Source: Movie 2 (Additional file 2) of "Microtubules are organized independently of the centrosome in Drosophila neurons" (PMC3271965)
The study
The authors ask whether the centrosome, a major microtubule-organizing center in many cells, has a role in organizing microtubules in developing and mature Drosophila neurons in vivo. They use live imaging, mutants of a centriole duplication gene and laser ablation of the centriole.

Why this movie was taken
It films cell bodies of dendritic arborization (da) sensory neurons in a living, uninjured embryo during dendrite outgrowth. 1407-Gal4 drives EB1-GFP, which binds growing microtubule plus ends and appears as moving comets; RFP-Fzr marks the centriole. Confocal imaging. Two panels in inverted grey (signal is dark): left appears to be EB1-GFP, right RFP-Fzr; the panels are not labelled. A red arrow in the first right-hand frame probably points to the Fzr spot, as red arrows do in the paper's figure. The printed clock runs from 0 to 91.35 s, about 2 s per frame. Scale bar 10 µm.

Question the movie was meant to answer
Where in the cell body do EB1-GFP comets first appear and move, relative to the centriole?

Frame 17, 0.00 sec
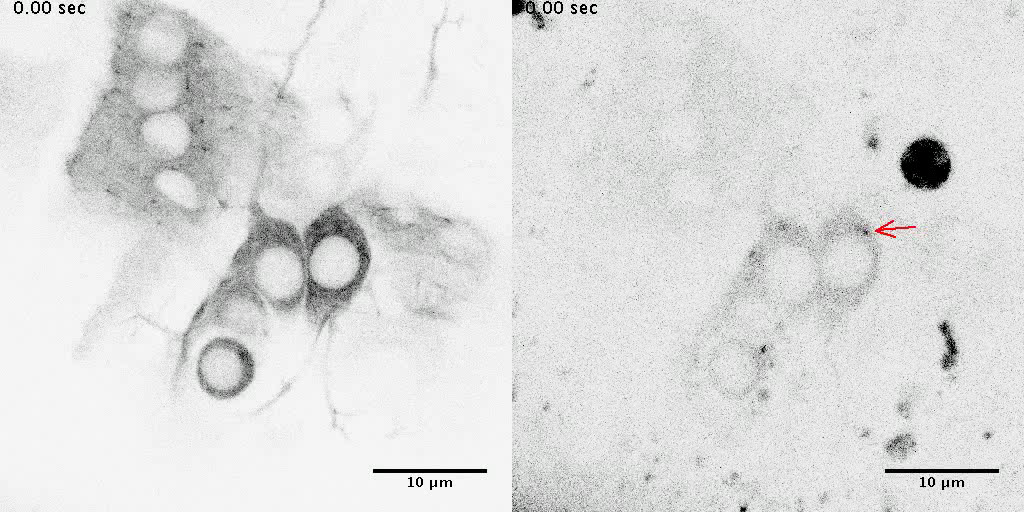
Embryonic da sensory neurons are extending dendrites, and each cell body must keep supplying and arranging microtubules for its processes. Microtubules carry cargo into dendrites and axon, and they grow by adding tubulin at their plus ends. EB1 binds the growing tip and leaves as the lattice matures, so EB1-GFP marks growth rather than whole microtubules. In many dividing cells, γ-tubulin at the centrosome nucleates microtubules, and comets stream outward from that one point. The movie asks whether the neuronal centriole, marked by RFP-Fzr, still acts this way or whether growth starts throughout the cytoplasm.

The neurons already have processes: two strongly expressing cell bodies sit side by side, with thin, partly branched processes nearby. EB1-GFP fills their cytoplasm as a soluble pool and is low in the large round nuclei, leaving only a thin cytoplasmic layer for microtubules. In the right-hand neuron, a small Fzr spot, probably the centriole, lies at the cytoplasm's edge beside the nucleus. EB1-GFP shows no obvious aster there, though the high soluble signal could hide comets. Small EB1-GFP specks are clearer in the paler neighbouring territory, which contains several nuclei and whose identity is uncertain. A single frame cannot reveal where growth starts or its direction.

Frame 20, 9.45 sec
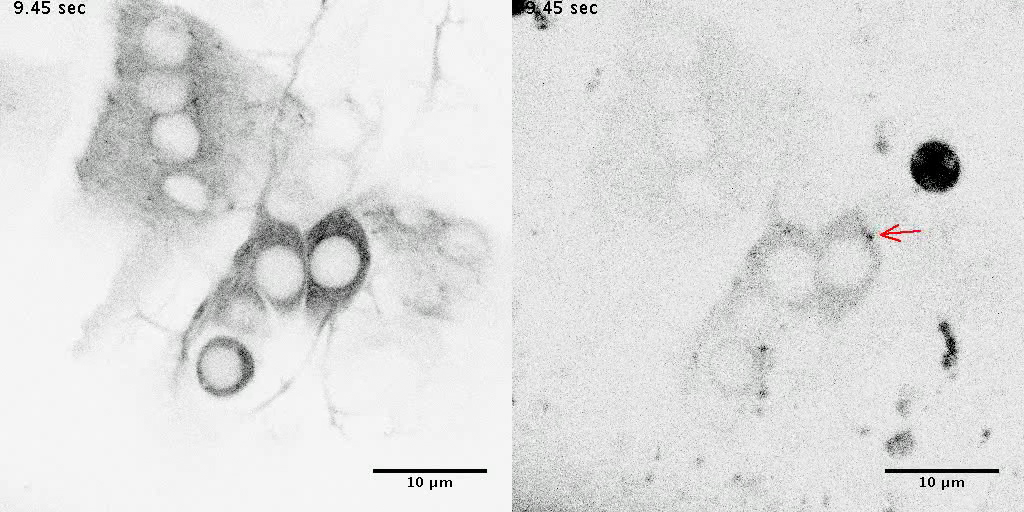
The marked neuron keeps its putative centriole in the thin cytoplasm beside the nucleus, while EB1-GFP shows no sign of growth streaming from it. The Fzr spot persists in all four time points but is not rigidly fixed: it slides about 0.5 µm along the nuclear side, away from the cell's apex, while the nucleus stays put. That favours a real structure over noise, and one held loosely. The adjacent neuron also shows one Fzr speck at every time point, above its nucleus near the dendrite base, which could be its centriole; a fainter one lies along its outer flank. Fzr, an activator of the anaphase-promoting complex, marks position here, not nucleating activity.

EB1-GFP forms no repeated outward tracks around the marked spot, but this is weak evidence against nucleation: EB1 comets in fly neurons typically advance a few tenths of a micrometre per 3.15 s step, and the soluble pool could mask them. Specks in the paler territory rearrange, probably as microtubules grow, yet that tissue also shifts by several tenths of a micrometre, so I cannot assign directions. The dendrite-like process above the paired neurons becomes easier to trace, probably through a shift in focus; nine seconds is short for such outgrowth.

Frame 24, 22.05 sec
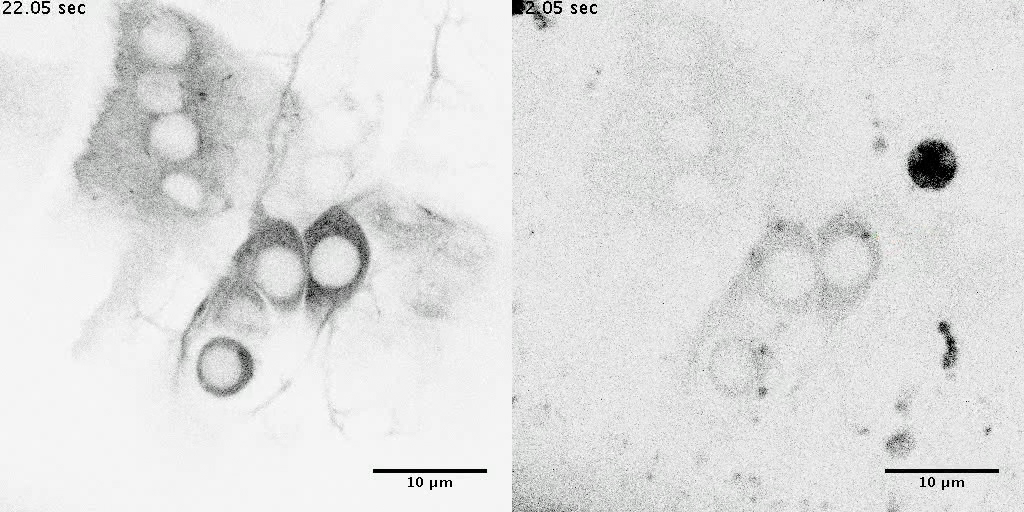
Microtubule growth is easiest to see away from the putative centriole. In the paler territory, EB1-GFP gathers into short dark streaks beside a nucleus and in the pale cytoplasm around the dendrite rising from the paired neurons. Those beside the dendrite are clearest at 15.75 and 18.90 s and have faded by 22.05 s. Such brief streaks fit plus ends that elongate, then stop or leave the focal plane. They show growth far from the marked spot, but not where it began, and probably not all of it is neuronal. Several changed too much in 3.15 s to be tracked.

The Fzr spot stays beside the nucleus of the marked neuron, and no train of comets leaves it, though the soluble pool could still hide them. In the adjacent neuron, the Fzr speck above the nucleus, near the dendrite base, recurs at every time point and may be its centriole. A second recurring speck along its outer flank keeps that assignment tentative.

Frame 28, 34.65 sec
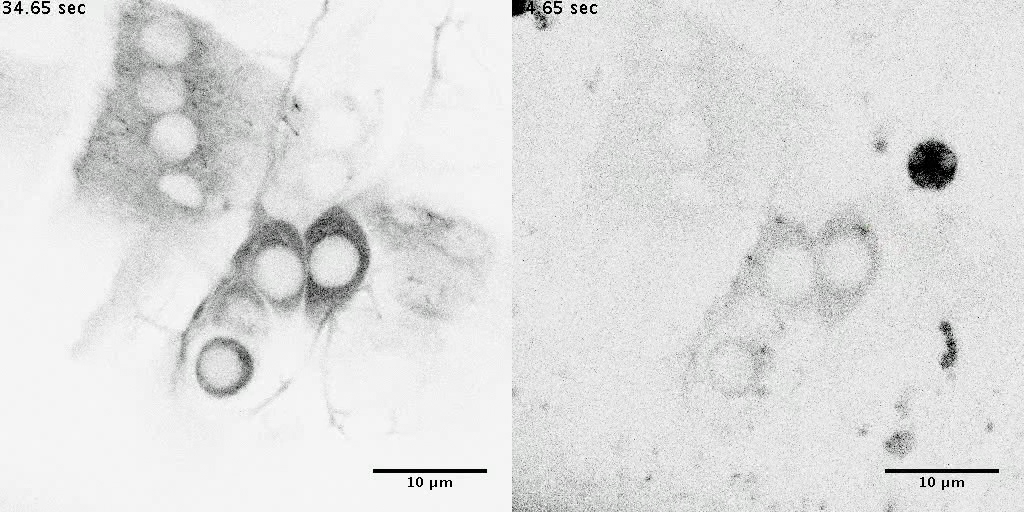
Microtubules keep growing at scattered sites, and the activity beside the dendrite has returned. There, the weak EB1-GFP texture at 25.20 s sharpens into short oblique streaks at 31.50 s, and more are distinct by 34.65 s, the longest about 1-2 µm. This is near where streaks faded earlier, so growth probably resumed or growing tips re-entered the focal plane. They lie beside the dendrite, partly angled across it, and may belong to an overlying cell, so they say little about the dendrite's own polarity.

In the paler territory, EB1-GFP streaks with varied orientations appear on both sides of a nucleus at 28.35 s and are rearranged by 31.50 s, with no shared focus. Several nuclei share cytoplasm without visible borders, which suggests a syncytium such as muscle, so this pattern may not be neuronal.

In the marked neuron, the Fzr spot stays within a few tenths of a micrometre despite fluctuating intensity, and no comet train emerges from it. The adjacent neuron's upper Fzr speck, steady until 28.35 s, begins to shift toward the dendrite base, about 0.4-0.5 µm by 34.65 s relative to its nucleus, while the flank speck stays. A moving speck is a weaker candidate for an anchored centriole.

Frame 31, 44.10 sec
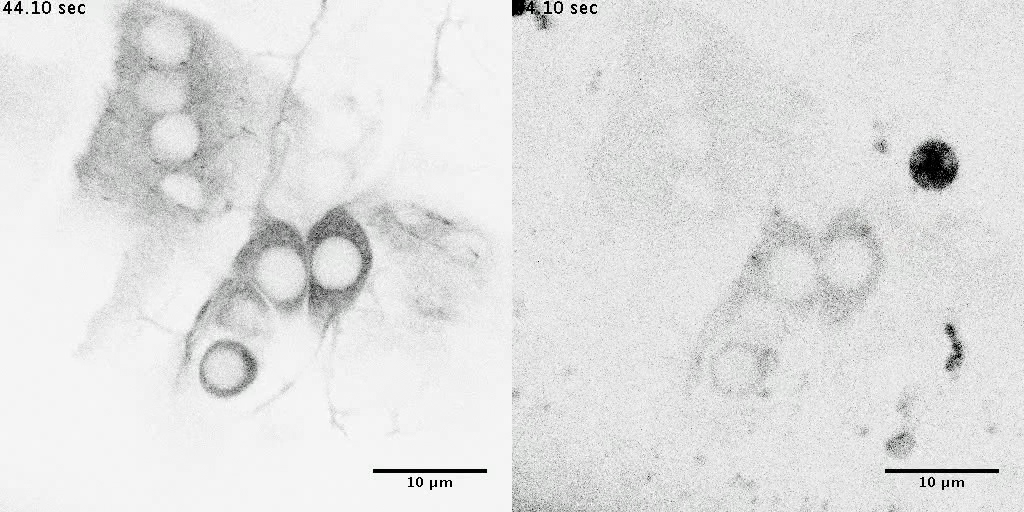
Microtubule growth continues in short, scattered bouts rather than from one lasting source. The EB1-GFP streaks beside the dendrite shrink to a remnant by 37.80 s and are essentially gone at 40.95 s, while a dense streak appears beside a nucleus in the paler, multinucleate territory at 37.80 s and is lost one time point later. By 44.10 s a fine oblique streak lies between that territory's nuclei and the dendrite. Growing tips probably lose EB1 when they pause or shrink, or they leave the thin focal plane. The cells also shift by a few tenths of a micrometre, so focus may explain some of this turnover, and I cannot link these streaks into tracks.

The adjacent neuron moves its upper Fzr speck into the base of its dendrite. Relative to the nucleus, the speck advances about 0.8 µm between 34.65 and 40.95 s, roughly 0.13 µm/s, through an intermediate position, then stops. That speed would suit slow microtubule-based transport, though nothing here reports a motor. The flank speck stays behind.

In the marked neuron, the Fzr spot weakens after 34.65 s and is hard to separate from background at 44.10 s, probably through defocus or bleaching rather than centriole loss. The absence of a visible comet train there is therefore less informative now.

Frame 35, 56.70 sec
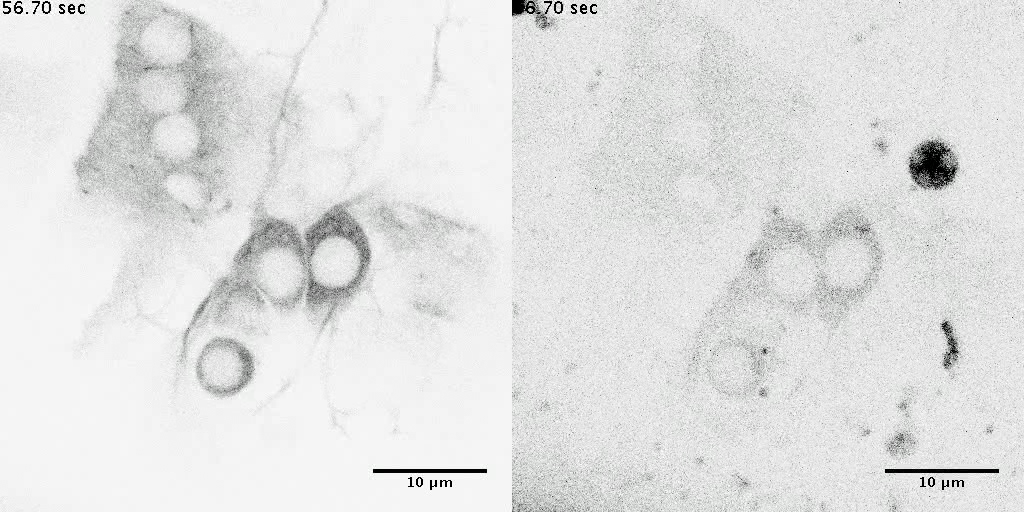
The marked neuron still holds its putative centriole beside the nucleus. Its Fzr spot is clear again at 47.25 s and stays detectable there through 56.70 s. Fzr specks near the small round cell below the pair dimmed and recovered over much the same period, so the earlier dimming was more likely defocus than bleaching. EB1-GFP forms no visible comet train at the marked spot, which is informative again, although the soluble pool could still mask weak nucleation. In the adjacent neuron, the Fzr speck that moved remains in the dendrite base.

Microtubules grow elsewhere in brief bouts. EB1-GFP streaks appear at the multinucleate territory's outer edge at 47.25 s, lie between its nuclei and the dendrite through 53.55 s, and gather near its elongated nucleus at 53.55 s. Most have faded by 56.70 s, when the dendrite is sharper and neighbouring tissue blurrier, so a focal shift probably contributes to the loss.

The two Fzr specks near the small round cell are sharper by 56.70 s. About 3.7 µm separates them, too far for a tightly engaged centriole pair. One lies at the outer edge of that cell's EB1-GFP-filled cytoplasm and the other about 0.7 µm outside it, so at least one probably belongs to another cell or structure.

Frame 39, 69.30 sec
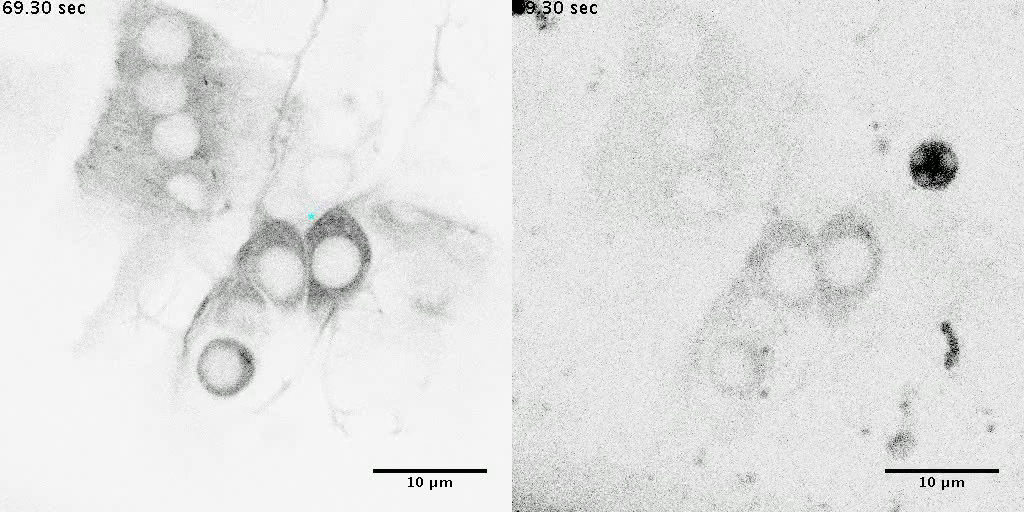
The marked neuron probably now has a microtubule growing along its cell edge, well away from its putative centriole. An asterisk, apparently added by the authors to follow a comet, appears beside the apex at 63.00 s; the same group marks EB1-GFP comets with stars in other embryonic da neuron movies [PMC3570434]. By 69.30 s it has moved about 1.3 µm down the edge facing the adjacent neuron, or about 0.2 µm/s, a plausible rate for a growing plus end. It keeps about 0.9 µm outside the edge, as a pointer beside a comet would. EB1-GFP inside the edge fluctuates no more there than elsewhere, so I cannot separate the comet from the soluble pool and this path rests on the marker.

The Fzr spot stays beside the nucleus, roughly 3.5-4 µm from the marker, whose path skirts the edge instead of radiating from the spot. This favours non-centriolar growth, but a microtubule could have started elsewhere before its tip was detected. It could also have come from the process at the apex: embryonic da dendrites have mixed polarity, so some plus ends grow toward the cell body [PMC3570434].

In the multinucleate territory, EB1-GFP streaks keep changing position, with two distinct ones near different nuclei at 69.30 s, consistent with dispersed growth.

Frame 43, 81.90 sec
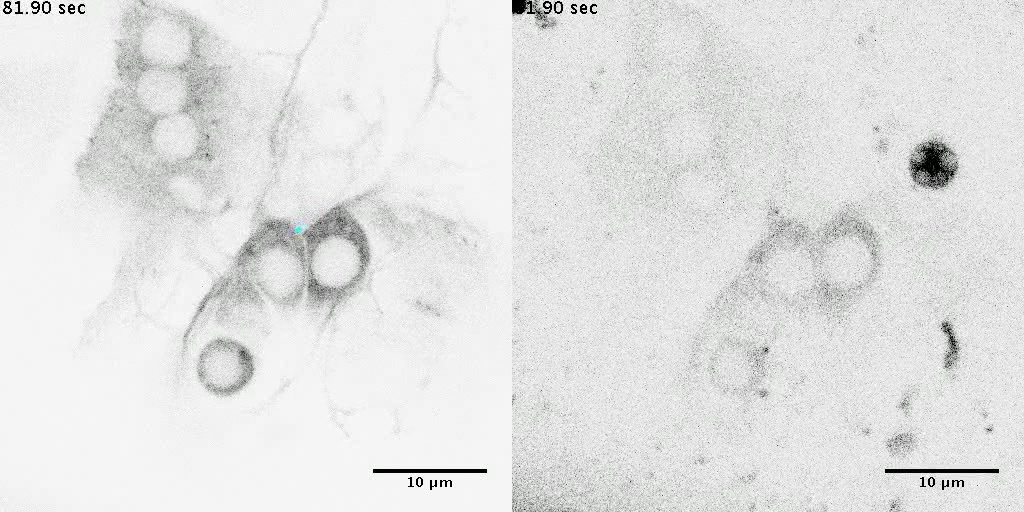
The marked neuron's tracked microtubule tip probably keeps growing along the cell edge, from the apex toward the cleft with the adjacent neuron. The authors' marker advances about 1.6-1.7 µm in 12.6 s, always in the same direction, while the nuclei barely move. Its first step is about 0.7 µm and later ones 0.2-0.4 µm, so growth may be slowing, perhaps as the tip meets the curved cortex, although hand placement could also explain this. The comet itself still cannot be separated from soluble EB1-GFP.

The Fzr spot is clear beside the nucleus at 72.45 s and faint afterward. The marker is now about 5 µm from it, but its path began near the apex and followed the edge, so increasing distance alone does not imply centriolar origin.

In the multinucleate territory, several EB1-GFP streaks lie roughly parallel beside one nucleus at 78.75 s, while others occupy separate sites. Most are gone by 81.90 s, when that tissue is blurrier, so defocus probably contributes.

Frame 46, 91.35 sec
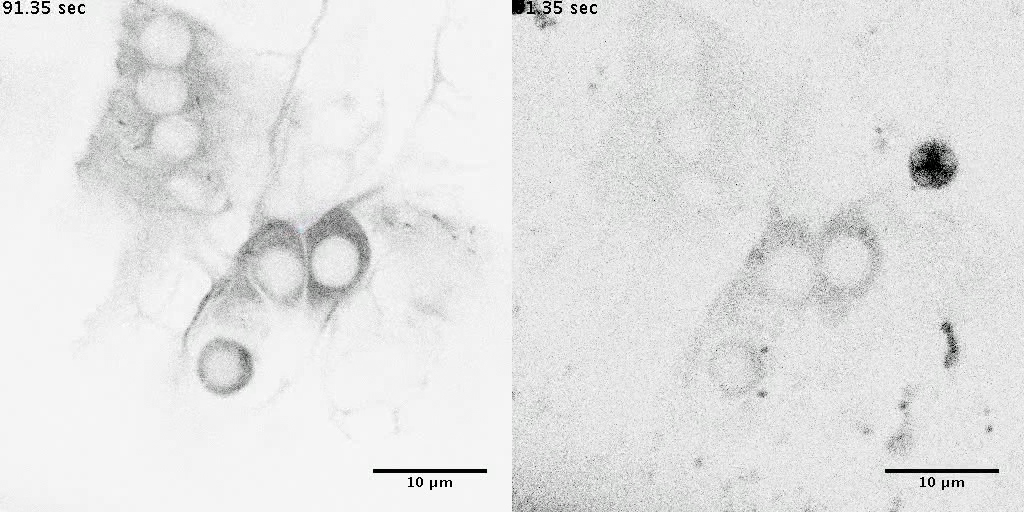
The tracked plus end in the marked neuron has probably stopped growing or left the focal plane. The authors' marker is gone by 85.05 s after about 3 µm of travel along the cell edge, averaging 0.15 µm/s, and no separable EB1-GFP comet remains at the cleft. Loss of EB1 would fit pausing or shrinkage at the cortex, but this is a guess.

The adjacent neuron, now dimmer, shows two short EB1-GFP densities from 85.05 s, one near the dendrite base and one on its flank. Both stay put through 91.35 s, so they are not travelling tips. The multinucleate territory starts another bout: distinct EB1-GFP streaks lie on both sides of one nucleus at 88.20 s. By 91.35 s the outer one appears up to 1 µm farther from that nucleus, a plausible growth step if it is the same tip, while another streak lies closer to the nucleus.

The two Fzr specks at and just outside the small round cell's edge remain. The marked neuron's spot is barely detectable at 85-88 s but reappears at its usual site at 91.35 s, so it was not lost. Overall, the movie favours dispersed growth without a centriolar aster, but soluble EB1-GFP prevents excluding weak centriolar nucleation, and the clearest streaks may not be neuronal.

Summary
Embryonic da neurons keep supplying their processes with microtubules, and EB1-GFP reports the growing plus ends. The paired neurons hold much soluble EB1-GFP in a thin cytoplasmic layer around the nucleus, which hides most comets. In the marked neuron, the Fzr spot, probably the centriole, stays beside the nucleus from 0 s, wandering only about 0.6 µm. It dims near 41-44 s, is detectable again at 47-72 s, fades at 79-82 s and reappears at 91 s. No aster or repeated comet train is visible around it: averaged over time, EB1-GFP at the spot is at most about 10% above the cytoplasm next to it, whereas in a neuroblast filmed for the same study it is about threefold brighter at one focus than 2 µm away.

From 63.00 to 81.90 s, the authors' marker moves about 3 µm from the apex along the edge facing the adjacent neuron, at about 0.15 µm/s. It probably follows one growing tip, although I cannot separate that comet from the soluble pool. A stationary EB1-GFP density recurs in the marked neuron's lateral cytoplasm, about 2.6 µm from the Fzr spot, so not every density is a travelling tip. Clearer EB1-GFP streaks come and go beside the dendrite (16-19 s and 31-35 s) and in the multinucleate, probably non-neuronal territory, through 91.35 s. Focus shifts contribute to that turnover. In the adjacent neuron, one Fzr speck moves into the dendrite base between about 28 and 41 s.

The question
The movie answers this partly. In the marked neuron, the one annotated comet is first flagged near the apex at 63.00 s, several micrometres from the Fzr spot, and follows the cell edge until 81.90 s instead of radiating from the spot. Frames with a detectable spot and no comet train (0-35 s, 47-72 s) also favour growth away from the centriole, and a strong neuroblast-like aster is excluded in this plane. However, the path rests on the marker, first detection is not necessarily the nucleation site, and soluble EB1-GFP could hide weak centriolar nucleation. The comet could also have entered from the process at the apex, because embryonic da dendrites have mixed microtubule polarity [PMC3570434]. One focal plane misses other comets. The distinct streaks elsewhere may not be neuronal, so they cannot settle the question.

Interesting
1. The multinucleate territory grows microtubules in scattered bouts, often beside its nuclei (28, 79 and 88 s). It may be muscle; in mammalian muscle cells, the nuclear envelope becomes the main nucleating site [PMC5640514]. I am moderately sure it is a syncytium, less sure the nuclei nucleate, since the enrichment beside nuclei is only modest. Test: a muscle marker, labelled γ-tubulin, and comet regrowth after cooling.

2. The tracked tip follows the cell edge, perhaps slowing after its first steps (69-82 s), and the marker is gone by 85.05 s. The cortex or existing microtubules could guide tips and promote catastrophe. Confidence is low, with one hand-placed track. Test: many tracks in dimmer EB1-GFP neurons with a membrane marker and fast volume imaging.

3. Fzr specks are not all anchored centrioles. The adjacent neuron's upper speck travels about 1.2 µm into the dendrite base (28-41 s, about 0.1 µm/s) and stays near there, while two specks about 3.8 µm apart persist throughout at and just outside the small round cell's edge. They could be mobile or separated centrioles, or other Fzr-positive structures. I am confident of the movement and persistence, not of their identity. Test: co-label a core centriole protein such as Sas-4 and a membrane marker.

